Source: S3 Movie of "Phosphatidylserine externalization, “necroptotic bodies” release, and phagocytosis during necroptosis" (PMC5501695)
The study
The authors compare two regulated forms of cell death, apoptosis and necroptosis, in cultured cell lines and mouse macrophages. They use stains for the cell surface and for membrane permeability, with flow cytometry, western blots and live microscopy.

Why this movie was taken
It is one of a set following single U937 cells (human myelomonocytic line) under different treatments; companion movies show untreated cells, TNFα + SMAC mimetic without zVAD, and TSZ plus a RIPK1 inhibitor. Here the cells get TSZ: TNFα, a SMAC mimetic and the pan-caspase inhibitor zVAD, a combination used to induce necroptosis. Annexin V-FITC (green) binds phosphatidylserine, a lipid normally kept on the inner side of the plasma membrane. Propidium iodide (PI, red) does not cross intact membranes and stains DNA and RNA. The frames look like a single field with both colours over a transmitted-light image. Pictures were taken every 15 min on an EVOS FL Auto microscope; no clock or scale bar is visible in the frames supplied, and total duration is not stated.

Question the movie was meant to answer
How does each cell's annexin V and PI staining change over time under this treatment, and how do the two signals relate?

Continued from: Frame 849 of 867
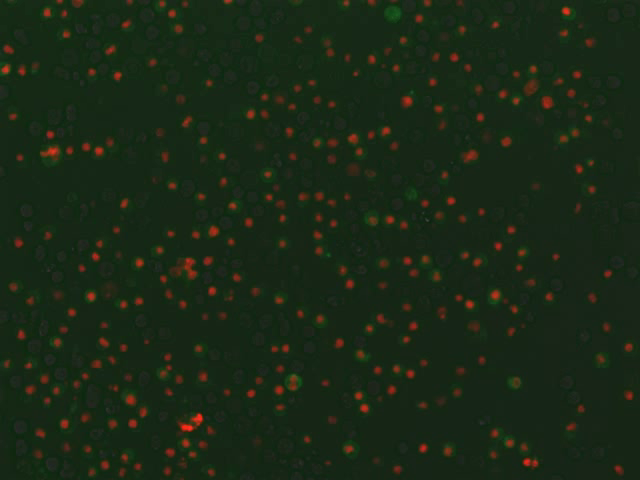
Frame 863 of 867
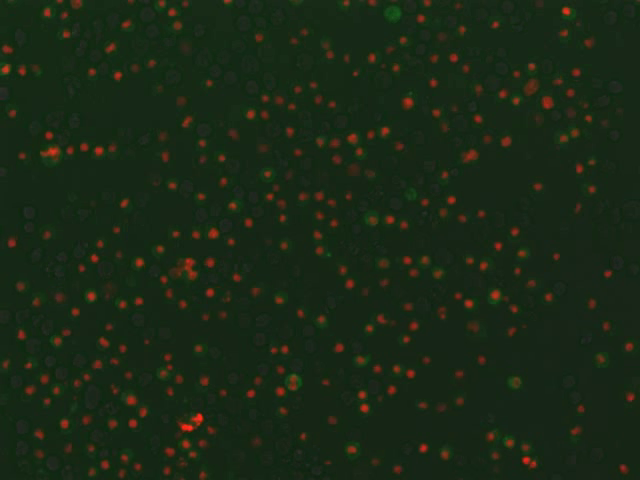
Membrane failure continues one cell at a time, right up to the last frames. A U937 cell right of centre and above the midline, with only a trace of PI before, now has a distinct PI-stained nucleus. At least two cells in the upper left part of the culture take up PI where none was visible, one of them within a single 15-min image, and another just below and right of centre becomes faintly positive. None shows clear annexin V first, so these late deaths still leave the order of signals unresolved. Most older nuclei do not brighten with them, which favours dye entry over rescaling.

The large cell below and right of centre keeps its compact PI body and annexin V off to one side, so its slow permeabilisation seems complete. Corpses shift slightly but mostly keep one nucleus. The brightest early annexin V-positive cell and the small one right of centre still exclude PI, and some cells remain unstained. Exposure came first in nearly all of the first cells to rupture, but later cells often showed both stains together or PI alone, and the response remains incomplete.

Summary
TNFα with a SMAC mimetic frees RIPK1 to drive death. With zVAD blocking caspase-8, RIPK1 and RIPK3 can activate MLKL, which damages the plasma membrane (known from other work; not visible here). Each 15-min image is held for about five frames, so the movie spans roughly 43 hours of imaging.

From frames 1 to 177, nearly all U937 cells kept phosphatidylserine hidden and PI out while shifting position and changing shape. Annexin V first appeared on intact cells at about frame 211, roughly 10 hours in. By frame 285 about two dozen whole cells bound it, mostly without PI, and some swelled. PI-positive bodies then rose from about 20 at frame 285 to 48 at 393, 94 at 501, 152 at 619, 229 at 739 and 308 at 863, cell by cell without a visible wave. Several swollen cells contracted around or before PI entry. Most corpses stayed whole with one compact nucleus, late deaths showed little annexin V, and some cells remained unstained.

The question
The movie answers it partly. Among the first cells to rupture (frames 285–393), annexin V was clear before PI in 24 of 27 traced, with a median lead of about three hours. Phosphatidylserine was therefore probably exposed before gross permeabilisation rather than merely reached through a rupture. The cell below centre bound annexin V by frame 285 and took up PI at about 341–345; the one near the lower edge bound it by 285 but showed faint PI only at about 501. The order is less clear later: annexin V came clearly first in 22 of 43 cells in frames 393–501 and 12 of 53 in 501–619, and by this measure in none of 144 after that, although a few very large, faint cells did show it by eye. Many of the 393–501 cells became annexin V-positive only as or after PI entered. The same counting in the companion movies gave 49 PI-positive bodies at frame 863 in untreated cells and 50 with the RIPK1 inhibitor, so most of these deaths depend on RIPK1. MLKL dependence cannot be judged from these movies.

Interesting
1. The brightest early annexin V-positive cell and the rim-stained one showed no clear PI from frame 1 to 863, although the brightest one's annexin V signal fell by about 60%. They may be durably sealed, or remnants lacking stainable nucleic acid. The persistence is clear, its cause is not. Test: Hoechst for DNA, and calcein retention or dextran entry for the barrier.

2. Late deaths showed much less annexin V than early ones. Bleaching of bound stain is not enough, because established corpses lost only about a fifth of theirs late in the movie (frames 633–845). With the RIPK1 inhibitor, some late-dying cells still bound annexin V strongly despite a similar fall in background, so the probe does not simply expire with time. Depletion by the many corpses in this well, or a briefer exposure, remains possible. Test: add fresh annexin V late, and compare RIPK3 or MLKL inhibition.

3. Several very large cells held out long after annexin V appeared, and the one left of centre finally showed several PI-stained bodies (frames 629–739). Greater membrane area or repair capacity might delay failure; ESCRT-III is reported to delay MLKL-driven death (PMC9622947). That cell may be multinucleate. Confidence is low, with few cells. Test: relate starting size and Hoechst-stained nuclear number to delay, with and without ESCRT-III knockdown.

4. A few cells broke into bright lobes without either stain, such as one beside the largest cell left of centre (frames 365–475). Similar breakage is common in the companion movie without zVAD, so some cells may escape caspase inhibition; this is a guess. Test: a caspase-3 reporter.

